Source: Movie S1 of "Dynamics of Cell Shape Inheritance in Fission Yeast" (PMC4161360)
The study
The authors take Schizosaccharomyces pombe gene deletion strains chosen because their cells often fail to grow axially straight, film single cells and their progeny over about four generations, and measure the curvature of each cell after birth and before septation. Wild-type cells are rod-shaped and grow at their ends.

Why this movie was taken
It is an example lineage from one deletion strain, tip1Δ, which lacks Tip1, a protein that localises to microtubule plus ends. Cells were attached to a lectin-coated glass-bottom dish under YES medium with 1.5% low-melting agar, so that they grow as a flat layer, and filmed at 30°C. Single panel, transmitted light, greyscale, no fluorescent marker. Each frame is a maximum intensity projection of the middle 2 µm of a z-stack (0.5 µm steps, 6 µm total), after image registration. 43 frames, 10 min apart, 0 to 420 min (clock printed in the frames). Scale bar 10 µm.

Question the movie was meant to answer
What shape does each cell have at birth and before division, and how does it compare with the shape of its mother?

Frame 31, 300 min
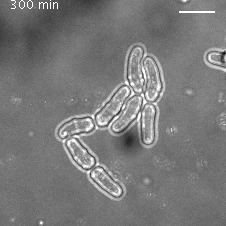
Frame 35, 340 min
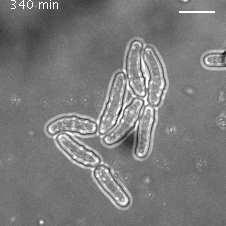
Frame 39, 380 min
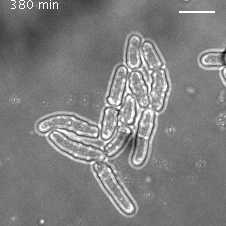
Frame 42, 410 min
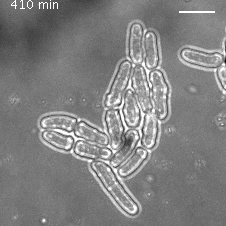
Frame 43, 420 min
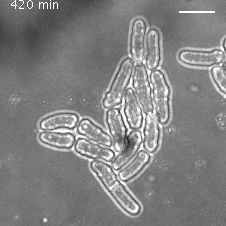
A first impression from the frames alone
A newborn end grows out as a sidestepped foot, marked off from the body by a cross-line. Frames: the septum is clear at 370 min. From 380 min the division-made end lengthens beyond a shoulder and shifts toward the free flank. By 410-420 min it is a broad, rounded foot with a bright line across its base. The opposite flank bore a dark wall-associated tag near the septum just before division (frames 36-38) and faces other cells. Inference: the first growth site at the new end may have been chosen off-centre because one side was blocked by the tag, the sister or a neighbour, or because weak landmark delivery left the site free to wander. The line is probably a scar or shoulder edge, but a misplaced septum is not excluded. This is the clearest start of a bend in the movie and occurs at new-end growth, not by slow drift at an old tip.

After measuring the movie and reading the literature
New cell end swells past a sharp step
In one daughter cell of a curved-cell yeast mutant, the end made by division lengthens and widens beyond a sharp step in the wall, probably the birth scar, but whether growth really started off to one side cannot be told from this movie.

What cannot be tested comes first: there is no wall stain, polarity marker or z-stack, and the movie stops 40 min after this daughter separates. Cause is therefore inference, from one cell.

The foot is real. The cell is, by my tracing, the upper daughter of *1.1.2.2, measured as nearly straight before septation. From the first separated frame its free wall carries a step, 0.29 um rising to 0.44 um over frames 39-42. The wall beyond the step lengthens, the step-to-end distance going from 2.0 to 3.9 um, and the end is 13-15% wider than the body. So the division-made end grew early.

The sideways part is weak. With a fitted body line the midline offset is 0.03-0.34 um; with a constant midline it is 0.39-0.44 um in frames 40-42, more than in any of 7 wild-type cells. Meanwhile the body turns 8 degrees while its foot stays against the sister. Rotation could create much of the appearance, but the two cannot be separated.

The cross-line is not a septum on this evidence. Brightness in the step zone reaches 4.0-6.7 SD above the body, against 13.5 for the true septum, and peaks toward the bright rim. A faint scar line remains possible. The dark tag sits in a crevice between cells well before septation and afterwards beside the sister's corner, so it is a poor candidate for a block.

How unusual is it? A step this large occurs in 1 of 8 other usable tip1D newborn cells and 0 of 7 wild-type cells; a smaller step in 4 of 8 and 1 of 7. These numbers count against calling it wild-type behaviour, but the cells are relatives from one movie per strain and the difference is not established. One wild-type cell does swing on its sister with a wide, tilted new end.

I favour growth beyond the birth scar in a daughter hinged on its sister. Scar-marked new-end growth, and tea1D daughters failing at opposite ends, are known (PMC3475658). The source paper shows new-end curvature in mal3D and an mto2D cell curving after misplaced Tea1, but its figures and table for this lineage stop before this daughter. What remains new is a sharp step in one tip1D cell. Scar staining with Cdc42 and Tea1 reporters, in isolated tip1D and wild-type cells, would decide.

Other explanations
1. Growth zone truly set off-centre by weak landmark delivery in tip1D, about 20%. For: step larger than in 7 of 7 wild-type cells, offset toward the free side, leaning foot; the paper shows an mto2D cell curving after Tea1 was misplaced (Fig. S5B). Against: offset vanishes to 0.03-0.12 um at frames 39-41 with a fitted body line; no marker; n = 1.
2. One-sided blocking by sister or neighbour, about 10%. For: contact on the opposite flank. Against: contact is not measured as force, and there is no isolated comparison.
3. Blocking by the dark tag, below 5%. It lies in the crevice between touching cells from about frame 31, and after division sits beside the sister's corner; contact with the foot's edge at frame 39 is not excluded.
4. Misplaced second septum, below 3%: peak far below the septum control and only 10-40 min after separation.
5. Depth overlap or projection, about 5%: a separate wall is seen around foot and sister, but z-slices are unavailable.

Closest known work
Nearest: PMC3475658 (opened, passages around search words): live DIC uses birth scars to separate old- and new-end growth; tea1D daughters commonly fail at opposite ends. Same: growth beyond a birth scar at a new end. Left as new: a sharp one-sided step with widening in one tip1D daughter.
PMC4161360 (opened; source): mal3D new-end curvature after asymmetric division (Fig. 2E) and mto2D curving after Tea1 misplacement (Fig. S5B). Differs: no step, different strains.
PMC11602027 (opened, passages): without Tea1-Tea4, cells stay cylindrical but under certain stresses often choose wrong sites and form bulged or T-shaped cells. Differs: no newborn-end step in the passages read.
PMC3798282 (search result only, not opened): model of fission yeast shape.

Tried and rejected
Two-wall tracing jumped walls in crowded cells (target frame 43, A32, B32, G34, top2), so I added a free-wall-only measure; that still fails for A32 and underreads target frame 43. I withdrew two statements from my first draft: that several other tip1D ends are equally wide (1 well-traced cell, D32, is), and that the sidestep is mostly rotation (they cannot be separated). Mother alignment to find which end had grown gave no reliable mark. First plotting attempt failed on three-channel frames.

